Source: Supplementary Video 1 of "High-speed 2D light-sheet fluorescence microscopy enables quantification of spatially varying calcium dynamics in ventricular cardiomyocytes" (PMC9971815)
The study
The authors use a custom dual-objective light-sheet microscope to image calcium and the cell membrane together in live ventricular muscle cells isolated from healthy adult male rat hearts, and relate calcium signals to cell structure.

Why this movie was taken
It is the example two-channel recording, with the channels aligned and merged. It shows one cell in a single optical plane. The cell is loaded with Fluo-4 (calcium indicator, brighter when calcium rises) and CellMask Orange (plasma membrane stain, labelling the surface membrane and t-tubules). The colours are not stated; from the frames, green appears to be Fluo-4 and magenta CellMask Orange. Para-nitroblebbistatin was added to uncouple contraction. Electrical pacing (0.5 Hz, 2 ms pulses) began 1 min before recording and runs for about the first half of the movie, then stops. Left or right ventricle is not stated. Acquired at 395 frames per second, down-sampled 16x in time, played at 2x real speed; printed clock 0.0 to 29.9 s. Scale bar 10 µm.

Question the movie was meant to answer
How does the calcium signal behave across the cell, in space and time, during pacing and after it stops?

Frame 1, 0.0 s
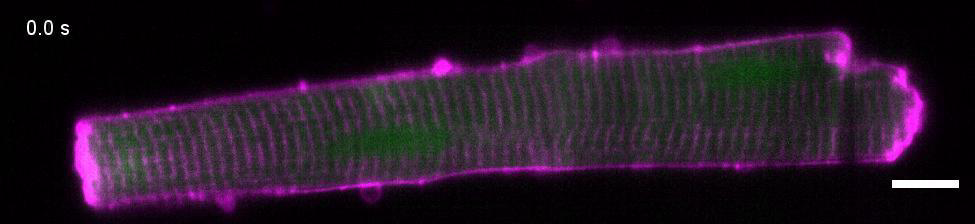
This is a single rat ventricular myocyte between paced beats, with cytosolic calcium low but not everywhere quiet. Fluo-4 is dim along most of the cell, yet a spot about 3-4 µm across stands out just beneath the surface beside one of two elongated tubule-free regions, and a broader focus is raised just inside the blunt, straight end. Both fit small spontaneous releases from the sarcoplasmic reticulum, though one frame cannot show how long they last.

CellMask outlines the surface membrane and the t-tubules, which carry it inward as transverse rows about 1.9 µm apart, matching sarcomere spacing. The rows look regular almost end to end, so most of the interior lies close to a tubule. The thick, stepped ends are probably former intercalated discs, and the small surface blebs may come from isolation. The tubule-free regions, brighter in Fluo-4, are most likely nuclei, since rat ventricular myocytes are commonly binucleate. Their brightness need not mean higher calcium, because Fluo-4 often behaves differently in nuclei.

In healthy myocytes, an action potential opens L-type channels in the t-tubules, and the entering calcium triggers ryanodine receptors on the adjacent reticulum, giving nearly synchronous release. SERCA and the sodium-calcium exchanger then restore resting levels. Para-nitroblebbistatin inhibits myosin, so calcium can cycle with little shortening to blur the signal. The recording asks whether each stimulus raises calcium uniformly, how nuclei follow, and whether the cell stays quiet once pacing stops.

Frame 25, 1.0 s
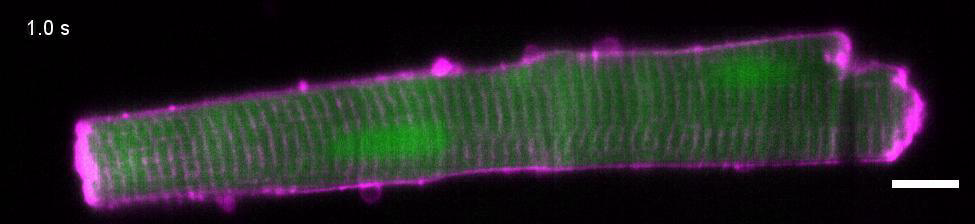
The myocyte has fired one calcium transient, most likely in response to a pacing pulse. It is still quiet at 0.2 s, but by 0.3 s Fluo-4 has brightened along the whole cell, as expected if the t-tubules carry excitation inward and trigger sarcoplasmic reticulum release at many sites nearly together. No wavefront is resolved. Release starts as patches scattered over both halves and evens out by about 0.7 s, probably as calcium diffuses between sites. The straight end looks brightest, but it was already bright before the pulse and only about doubles, while cytosol elsewhere rises three- to fourfold, so it does not release most strongly.

The two tubule-free regions lag: they barely stand out at 0.3 s, brighten by 0.5 s, and stay bright while the cytosol dims. This strengthens their identification as nuclei, which calcium probably enters and leaves mainly by diffusion through nuclear pores, as proposed for rat ventricular myocytes (PMC6373492). Cytosolic decay is slower than the rise, consistent with SERCA and sodium-calcium exchange, and remains incomplete at 1.0 s. The tubule rows barely shift, so contraction is well uncoupled.

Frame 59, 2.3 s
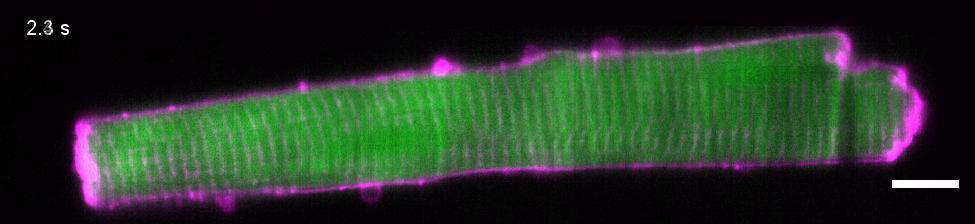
The myocyte has finished recovering from the first beat and fired again, about 2 s after the first transient. That matches the 0.5 Hz pacing and supports electrical triggering. Cytosolic Fluo-4 falls most of the way by about 1.6 s and changes little to 2.1 s, as SERCA probably refills the sarcoplasmic reticulum and the sodium-calcium exchanger exports the calcium that entered.

The interval between beats is not silent. A spot about 3 µm across flashes beneath the surface between the straight end and the nearer nucleus at 1.8 s, and others appear near that nucleus at 2.0 s; the first lasts no more than about 0.1 s. They fit calcium sparks, in which a cluster of ryanodine receptors opens spontaneously. Fluo-4 also stays raised in a focus just inside the straight end. None of these spreads as a wave, so the stores leak locally while the cell as a whole stays stable.

The nuclei dim more slowly, still fading through 1.9 s, as expected if their calcium leaves mainly by diffusion into the cleared cytosol. By 2.3 s the cytosol has brightened along the whole cell and the nuclei barely stand out from it. The half toward the straight end again looks brighter, but both halves rise about threefold from their pre-beat level, so dye or illumination explains this better than stronger release. The tubule rows stay in place.

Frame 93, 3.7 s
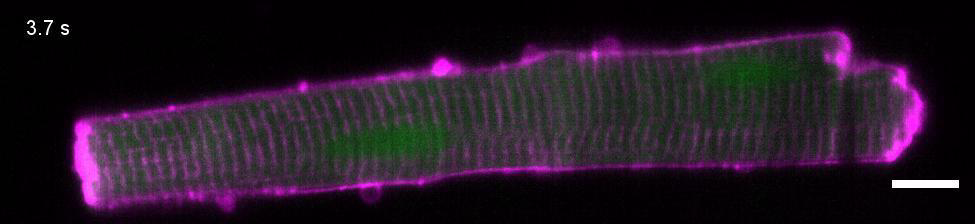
The myocyte is clearing calcium from its second beat, and the cytosol recovers together along its length with no region left behind. Cytosolic Fluo-4 falls fastest up to about 2.7 s, then more slowly, and is close to its resting level by 3.7 s. In rat ventricle, SERCA is known to take back most of the released calcium and the sodium-calcium exchanger exports most of the rest, so extrusion slows as free calcium drops.

The cytosol just inside the straight end now falls below the level it held before the first two beats, and its bright focus disappears. Release there has probably paused, which argues that part of its earlier brightness was calcium and not fixed dye.

The nuclei follow their own time course. They stand out by 2.6 s as the cytosol dims around them, stay bright at 2.7 s, then fade gradually through 3.7 s. With no tubules crossing them, they most likely drain through nuclear pores.

This repeats the first beat's recovery, suggesting that calcium entry and removal are roughly balanced under pacing. A small spot near the surface in the far half at about 3.4 s may be a spark; no wave is resolved. The tubule rows stay in place, and they look sharper only because overlapping Fluo-4 has dimmed.

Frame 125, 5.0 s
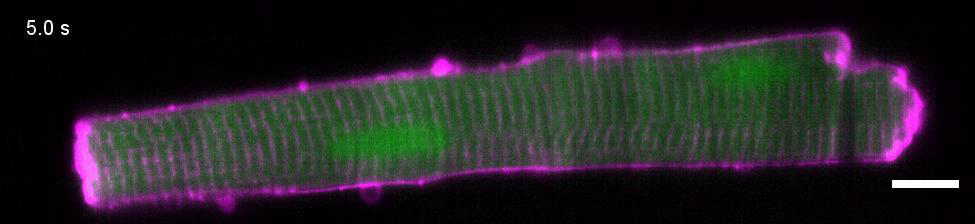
The myocyte fires its third calcium transient, again about 2 s after the last, so release keeps following the 0.5 Hz pacing. Just before it, two brief spots, each a few micrometres across, flash in the far half: one beside the far nucleus at 4.0 s and one nearer the opposite surface at 4.1 s. Each is gone within about 0.1 s, as expected for calcium sparks, and neither spreads.

Cytosolic Fluo-4 reaches its lowest level at 4.2 s and is bright along the whole cell by 4.3 s. No wavefront is resolved, as expected if t-tubules trigger sarcoplasmic reticulum release nearly everywhere together. By 5.0 s the cytosol is well into recovery but not yet back to rest.

The half toward the straight end looks brightest for a third time, yet both halves rise about threefold from their own pre-beat level. That favours a fixed cause such as dye or illumination over stronger release. The dark band crossing the cell near the stepped end lies in line with the notch and persists throughout, so it is probably a light-sheet shadow, not a failed release zone.

Both nuclei were still dim at 4.2 s, stand out by 4.5 s and remain bright at 5.0 s, repeating their slower filling and emptying.

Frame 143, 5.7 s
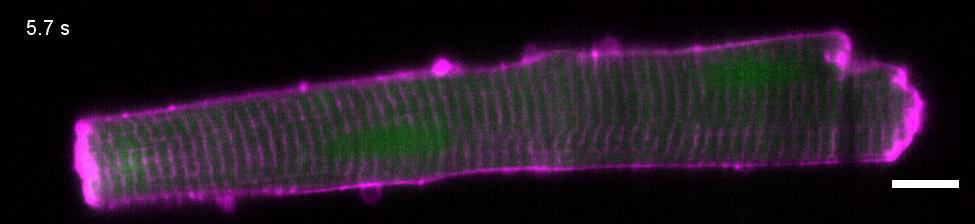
The myocyte is clearing its third beat, but the cytosol next to the straight end breaks from the shared recovery. Elsewhere, cytosolic Fluo-4 keeps falling toward rest as SERCA and the sodium-calcium exchanger probably finish removal, and both nuclei fade gradually while still standing out, as before.

Within several micrometres of the straight end, Fluo-4 stops falling and a focus 4-5 µm across brightens from about 5.4 s and is still raised at 5.7 s. This is well before the next pulse is due, so it is most likely spontaneous sarcoplasmic reticulum release. Isolated sparks typically last only tens of milliseconds, so this longer, wider signal suggests several neighbouring ryanodine receptor clusters firing. It has not spread along the cell.

This is the same place that was raised before the first two beats and quiet after the second, so the site appears to switch on and off. Locally high store load, sensitive receptors or damage at the former cell junction could each contribute. At 5.7 s a spark-like spot also appears beneath the surface near the outer end of the nearer nucleus. The tubule rows stay in place, so movement does not explain the brightening.

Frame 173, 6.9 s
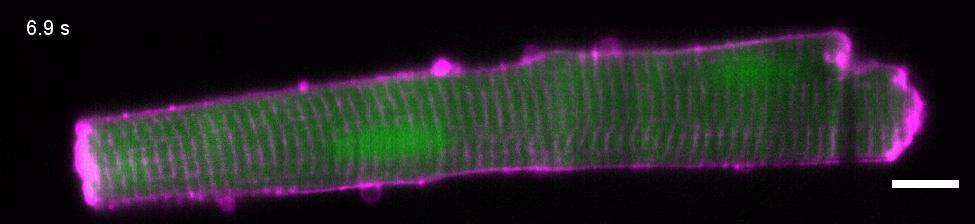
The myocyte contains the release near its straight end and then fires a fourth paced beat. That local Fluo-4 signal fades through 5.9 s and is nearly gone by 6.1 s without travelling along the cell, and the spark-like spot near the outer end of the nearer nucleus flickers again at about 5.9 s and then vanishes. Both stayed local and did not grow into a wave. Neighbouring release sites were probably not sensitive enough, or the calcium reaching them was too low, to relay them.

By 6.3 s, about 2 s after the third transient, the whole cell is bright, including the straight end, so its ryanodine receptors and stores had recovered enough to respond. Release is uneven at this moment: a bright patch of cytosol beside the nucleus nearer the straight end evens out by 6.5 s. Fixed dye or illumination would not vanish so quickly, so some release sites probably fire earlier or more strongly before diffusion smooths the signal.

Both nuclei lag again, standing out by 6.5 s and staying bright at 6.9 s while the cytosol clears.

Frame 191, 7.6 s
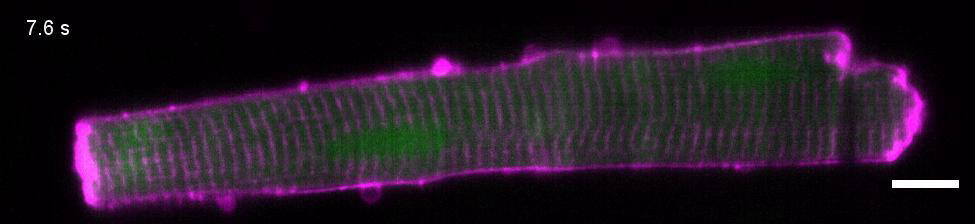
The myocyte is clearing its fourth beat. Cytosolic Fluo-4 falls along most of the cell, with much of the drop by about 7.2 s and a slower decline to 7.6 s, as SERCA and the sodium-calcium exchanger probably finish removal. Both nuclei fade more gradually and now stand out strongly from the cleared cytosol, again consistent with slow drainage through nuclear pores.

The cytosol near the straight end again departs from this recovery. From about 7.4 s a patch there looks brighter than its neighbours, and it is still raised at 7.6 s, before the next pulse is due near 8.2 s. It is fainter than the release at 5.5 s and could partly be slow local clearance. Its place and timing, a little over 1 s after the beat in both cases, favour renewed spontaneous release, probably once the local stores have refilled and the ryanodine receptors have recovered.

Release is not confined to that end. Brief spots a few micrometres across appear in the far half at 7.1 s and, near the surface, at 7.6 s, and fit sparks. The first comes while the transient is still declining; such late sparks are known from paced rabbit ventricular myocytes (PMC5796647). No wave has spread from any site.

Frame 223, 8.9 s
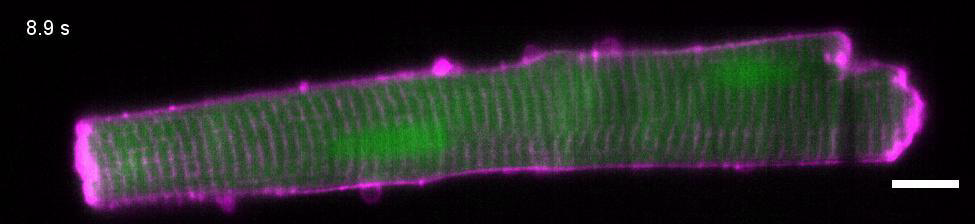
The myocyte makes several local releases late in its rest and then fires a fifth paced beat. The patch raised near the straight end at 7.6 s weakens by about 8.0 s. Meanwhile spots light up at three other places: beside one surface at 7.7 s and beneath the opposite surface at 7.8-8.0 s, both between the straight end and the nearer nucleus, and in a patch about 5 µm long off that nucleus's inner tip from 7.8 s until the beat. Each stays in place, so they are probably separate ryanodine receptor clusters, firing as stores refill, and not one spreading wave.

By 8.2-8.3 s, about 2 s after the fourth transient, Fluo-4 is bright along the whole cell, including these sites, so their stores can still answer a pulse. The early transient is again uneven, with brighter cytosol between the straight end and the nearer nucleus and along that nucleus's flank toward the surface. A patch beside the far nucleus is also early. Some release sites may regularly fire earlier or more strongly, perhaps through denser or better-coupled tubule-reticulum junctions, and they lie in both halves. The contrast has mostly evened out by 8.7 s, as expected if diffusion and uptake erase local gradients.

Both nuclei lag again, standing out by 8.5 s and outlasting the cytosolic signal at 8.9 s.

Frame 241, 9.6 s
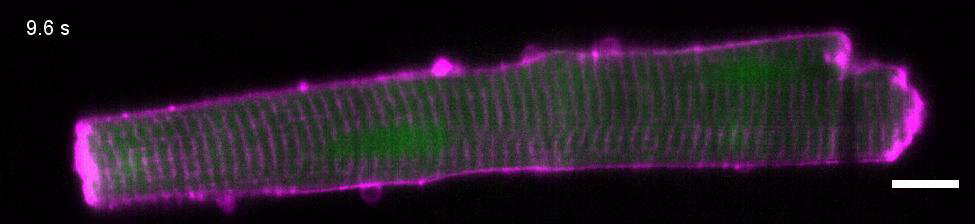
The myocyte is clearing its fifth beat, and most of the length recovers together. Cytosolic Fluo-4 drops fastest up to about 9.1 s and then only creeps down to 9.6 s, the same slowing seen after earlier beats and expected as SERCA and the sodium-calcium exchanger work against ever lower free calcium. Both nuclei dim steadily but still stand out at 9.6 s, so they continue to drain behind the cytosol.

The cytosol just inside the straight end again stays brighter than its neighbours. This time it is already raised at 8.9 s and shows no clear new rise, so slower local removal, low-level leak from the reticulum or fixed dye differences fit as well as another discrete release. The distinct episodes at 5.5 and 7.4 s therefore may not recur after every beat.

From about 9.5 s a spot some 3-4 µm across brightens in the cytosol across from the nucleus nearer the stepped end, reaching nearly 40% above its surroundings at 9.6 s. Its size and sudden onset fit a calcium spark, so the half away from the straight end also releases calcium spontaneously. No wave is visible.

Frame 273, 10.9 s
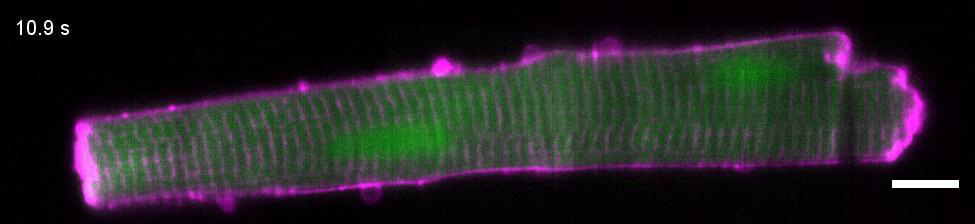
The myocyte fires its sixth paced beat on schedule, about 2 s after the fifth, so each stimulus so far has probably still triggered near-synchronous sarcoplasmic reticulum release. Before it, the spark across from the far nucleus ends by about 9.8 s, and another brief spot flashes near the surface just inside the straight end at 9.7 s. Cytosolic Fluo-4 then sinks to its lowest level at 10.1 s, and the raised signal inside the straight end fades without spreading, so none of these grew into a wave.

By 10.3 s calcium is high along the whole cell, including the straight end. Cytosol near the surface between that end and the nearer nucleus is again among the brightest, and a small patch there persists at 10.4 s, which fits locally stronger or later release. Cytosol beside the far nucleus is also among the first to brighten.

The nuclei overlap in brightness with the cytosol at 10.3 s, then stand out from 10.4 s and stay bright at 10.9 s as SERCA and the sodium-calcium exchanger probably clear the cytosol. The nearer nucleus is still brightening at 10.4 s, supporting delayed filling from the cytosol. The tubule rows hold their spacing.

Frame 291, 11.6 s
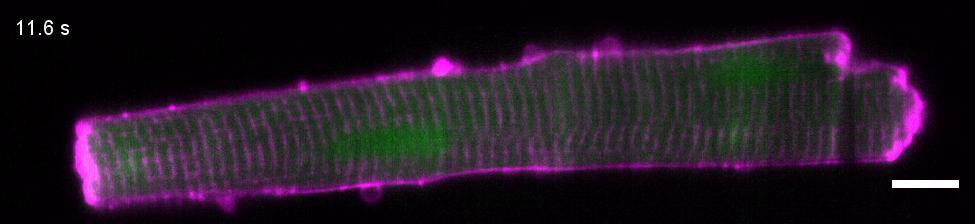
The myocyte is clearing its sixth beat, with cytosolic Fluo-4 falling along most of its length and close to rest by 11.5 s. Both nuclei fade in parallel but still stand out at 11.6 s, as expected if they empty slowly into a cytosol that SERCA and the sodium-calcium exchanger have probably already cleared.

Clearance is not quite uniform. Cytosol off the nearer nucleus's inner tip stays brighter at about 10.9-11.4 s, with its decline interrupted by small plateaus, then blends in by 11.5 s. It is the patch that fired just before the fifth beat, so late release there is more likely than slow removal; late sparks during a falling transient are known from paced rabbit myocytes (PMC5796647). Just inside the straight end, calcium again remains raised through 11.6 s without spreading.

At 11.6 s a bright spot appears across from the nucleus nearer the stepped end, within about 0.5 µm of the spark at 9.6 s and at the same delay of about 1.4 s after the beat. Nearly 40% above its surroundings, it is a second spark from what is probably the same release site, one that reopens once its store and receptors have recovered. No wave follows.

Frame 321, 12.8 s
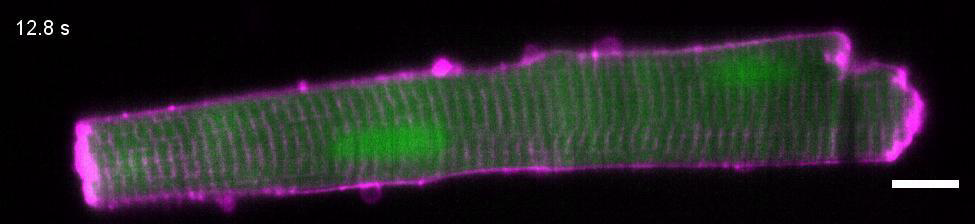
The myocyte fires its seventh paced beat about 2 s after the sixth, so pacing still governs release. Beforehand, the cytosol settles to its lowest Fluo-4 level by 12.0 s. The raised signal inside the straight end dwindles without spreading, and the faint spot across from the far nucleus is gone by 11.9 s, so any leak there stayed brief and local.

By 12.2 s calcium is high along the whole cell. Cytosol between the nearer nucleus and the surface is again among the brightest, and part of it still lingers at 12.7 s before blending in by 12.8 s. This recurrence favours a structural bias, such as better-coupled release sites or weaker local removal, over chance.

The nearer nucleus is dimmer than that flank at 12.2 s, yet clearly brighter than it at 12.4 s, while the cytosol is already falling. The nucleus therefore keeps filling as the cytosol clears, as expected if calcium enters by diffusion. Both nuclei remain bright at 12.8 s.

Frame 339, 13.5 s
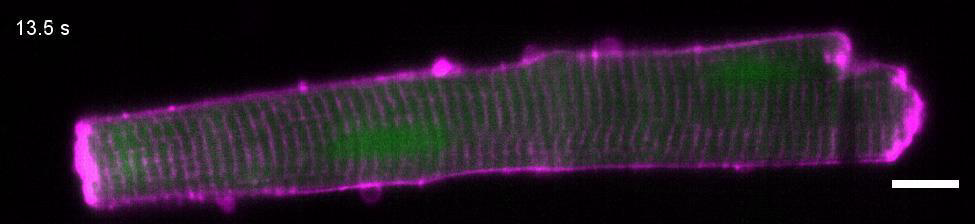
The myocyte is clearing its seventh beat, with the same ordering as before: the cytosol approaches its resting Fluo-4 level while both nuclei still hold calcium. Cytosolic signal drops mainly up to about 13.1 s and then changes little, as SERCA and the sodium-calcium exchanger probably finish removal.

The nearer nucleus dims steadily through 13.5 s, and its middle does so evenly rather than from its long edges inward. That suggests calcium mixes within the nucleus faster than it leaves, so exit through the envelope's pores may be the slow step, although optical blur could hide a shallow gradient. Its pole toward the straight end is the exception and stays relatively bright from about 13.3 s, which earlier beats did not show; release in the adjoining cytosol could be holding it up.

From about 13.3 s a spot also brightens beside the surface between the straight end and that nucleus, where one flashed at 7.7 s. This recurrence fits a release site that fires repeatedly. Just inside the straight end, cytosolic calcium stays raised without a sharp rise, so slow local removal or leak fits as well as renewed release. The spot across from the far nucleus, seen after two earlier beats, is not evident by 13.5 s. No wave appears.

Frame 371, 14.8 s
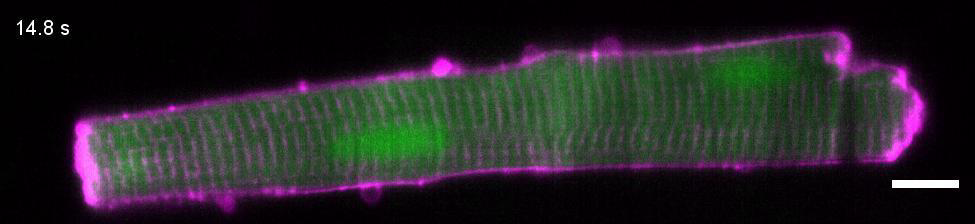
The myocyte fires its eighth paced beat about 2 s after the seventh, so each pulse so far still appears to trigger release. Before it, cytosolic Fluo-4 sinks to its lowest level by 13.9-14.0 s, but local release continues: the spot beside the surface between the straight end and the nearer nucleus flickers until about 13.9 s, and that nucleus's outer pole and the cytosol off its inner tip stay raised. A small area just inside the straight end is also slightly raised. None of these spreads, so the sites act separately.

By 14.2 s calcium is high along the whole cell. The brightest cytosol is a patch a few sarcomeres long between the nearer nucleus and the surface, the same flank as on earlier beats. It has blended in by 14.4 s, so it probably marks locally stronger or later release that diffusion soon smooths, since fixed dye or illumination would persist.

The nearer nucleus again fills late, standing out at 14.4 s and staying bright at 14.6 s while the cytosol clears, then dimming slightly by 14.8 s. With pacing due to end near mid-recording, a pulse around 16.1 s will show whether this was the last driven beat.

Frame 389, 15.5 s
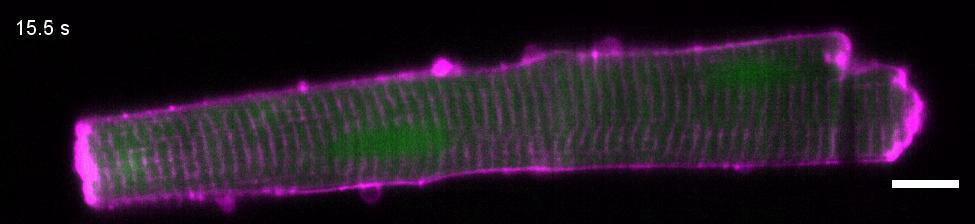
The myocyte is clearing its eighth beat, and a brief local calcium release interrupts the recovery. Fluo-4 brightens just beneath the surface membrane beside the nearer nucleus, in a spot roughly 3 µm across. The spot is faint at 15.1 s, brightest at 15.2 s and gone by 15.4 s, and it does not spread. That size and brevity fit a calcium spark, in which a cluster of ryanodine receptors opens spontaneously and then closes as the released calcium diffuses away and is pumped back. It lies about one sarcomere from the spot seen at the start of the recording, on the flank that is often brightest early in paced beats, so sensitive or well-loaded release sites there could explain all three, though the link is not proved.

Elsewhere the cytosol nears its resting level by 15.5 s, while both nuclei dim gradually and still stand out. Calcium just inside the straight end again stays raised without a clear new rise. The neighbouring sites did not relay the spark, so the cell remains free of waves.

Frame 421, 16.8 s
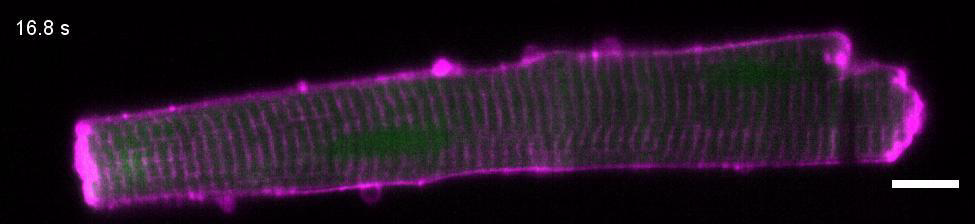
The myocyte has stopped beating: the transient due near 16.1 s does not come, and Fluo-4 keeps sinking through 16.8 s. A paced transient takes more than a second to clear, so one could hardly have been missed. The eighth beat was therefore probably the last driven one, with pacing ending near mid-recording as described, although a single failed capture would look the same until the next pulse time passes. The silence also supports electrical triggering of the earlier transients. Healthy ventricular myocytes lack strong pacemaker current, and inward-rectifier potassium channels hold them at a stable resting potential.

With no whole-cell release, both nuclei drain further than the 2 s cycle allowed, fading steadily until they only modestly exceed the cytosol. The cytosol also sinks below its level between beats, so pacing kept both from fully settling.

Sparks continue without the stimulus. Spots about 3-4 µm across flash under the surface just beyond the nearer nucleus at 15.6 s and in mid-cell at 16.4 s. From about 16.6 s a wider one reopens beside the surface between the straight end and the nearer nucleus, the site active before the last paced beat, and lasts about 0.3 s. Cytosol just inside the straight end stays slightly brighter. No wave appears.

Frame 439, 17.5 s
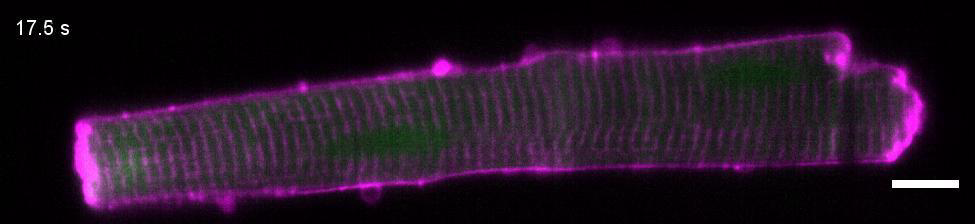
The resting myocyte makes another spontaneous local calcium release, without an electrical trigger. By 17.0 s Fluo-4 has brightened between two or three t-tubule rows, in cytosol between the nearer nucleus's inner tip and the surface. It fades by about 17.2 s; a weaker spot then flickers some 3 µm further from the straight end at 17.3 s, and both are essentially gone by 17.5 s. The main patch is several micrometres long and lasts a few tenths of a second, longer than a typical spark, so several neighbouring ryanodine receptor clusters probably fired together or in succession, and the later spot may be a one-step relay or an independent spark. Diffusion and SERCA probably then cleared the calcium before distant sites responded.

This is the same patch that fired just before the fifth beat and lingered after the sixth, so release there recurs with and without pacing. Rat myocytes are known to keep their reticulum well loaded at rest, which could sustain such events.

Just inside the straight end, Fluo-4 remains raised over 3 s after the last beat and rises slightly, which makes slow removal alone less likely than leak, repeated small releases or fixed dye differences. Both nuclei fade slightly further.

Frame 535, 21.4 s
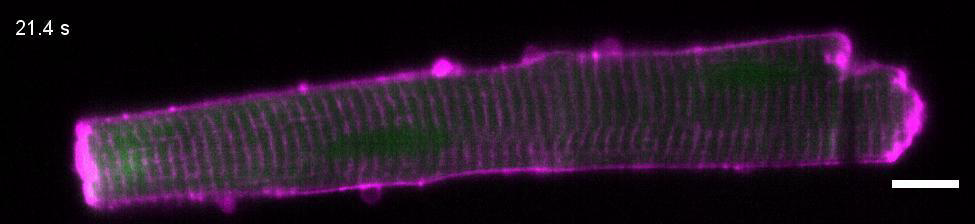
The myocyte stays electrically silent but keeps releasing calcium at scattered sites and, more steadily, just inside its straight end. No whole-cell transient appears up to 21.4 s, although two more pulses would have been due, which supports the end of pacing over a single failed capture.

Near the straight end, Fluo-4 brightens at 20.3 s, peaks around 20.6-20.7 s across a few t-tubule rows and then stays raised to 21.4 s. At 20.7-21.0 s a spot toward one flank of this zone also lights up, where sparks flashed at 9.7 and 17.8 s, so separate ryanodine receptor clusters probably fire in turn. No wave travels along the cell; waves in cardiac myocytes move at roughly 100 µm/s (PMC8706945) and would have crossed it in this time.

This new, lasting rise long after the last beat shows that fixed dye and slow removal cannot fully explain the raised signal there. Repeated release, perhaps from damage-related calcium entry and local store overload, fits better.

Brief sparks occur in both halves: beneath the surface in mid-cell at 17.9 s, in the far half at 18.7 s, beside the far nucleus at 21.0 s and, 4-7 µm across, near it at 21.4 s. Spontaneous release is therefore not confined to the damaged-looking end. The nuclei barely change, so their remaining contrast may largely reflect dye behaviour.

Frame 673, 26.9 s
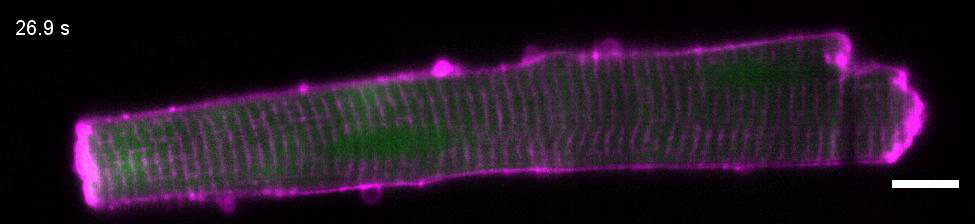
The resting myocyte now releases calcium over a much wider region, but from several fixed sites that switch on one after another rather than as one travelling wave. Brief sparks still flash in both halves around 21.5-22.5 s. A mid-cell site near the surface brightens from about 22.6 s. At 23.4 s a patch about 6 µm long opens just beneath the surface beside the nearer nucleus, followed at about 23.7 s by one off that nucleus's inner tip; by 24.4 s another is active between the nucleus and the straight end. These stay in place until about 25 s, then fade. The straight end, already raised, changes little meanwhile, so the activity does not start there. Calcium from one site may help its neighbours fire, but no front crosses the gaps, so relay still fails.

The nearer nucleus brightens gradually, reaching nearly one and a half times its 21.4 s level by 24.9 s, and then fades slowly, while the far nucleus changes little. Nuclear calcium thus follows local cytosol, and dye behaviour is not the whole explanation.

A further patch appears beside the surface between the straight end and the nucleus at 26.1 s, and another on the nucleus's surface-facing flank by 26.4 s, which persists to 26.9 s without spreading. Rest has probably let stores refill and receptors recover, so more sites stay active together.

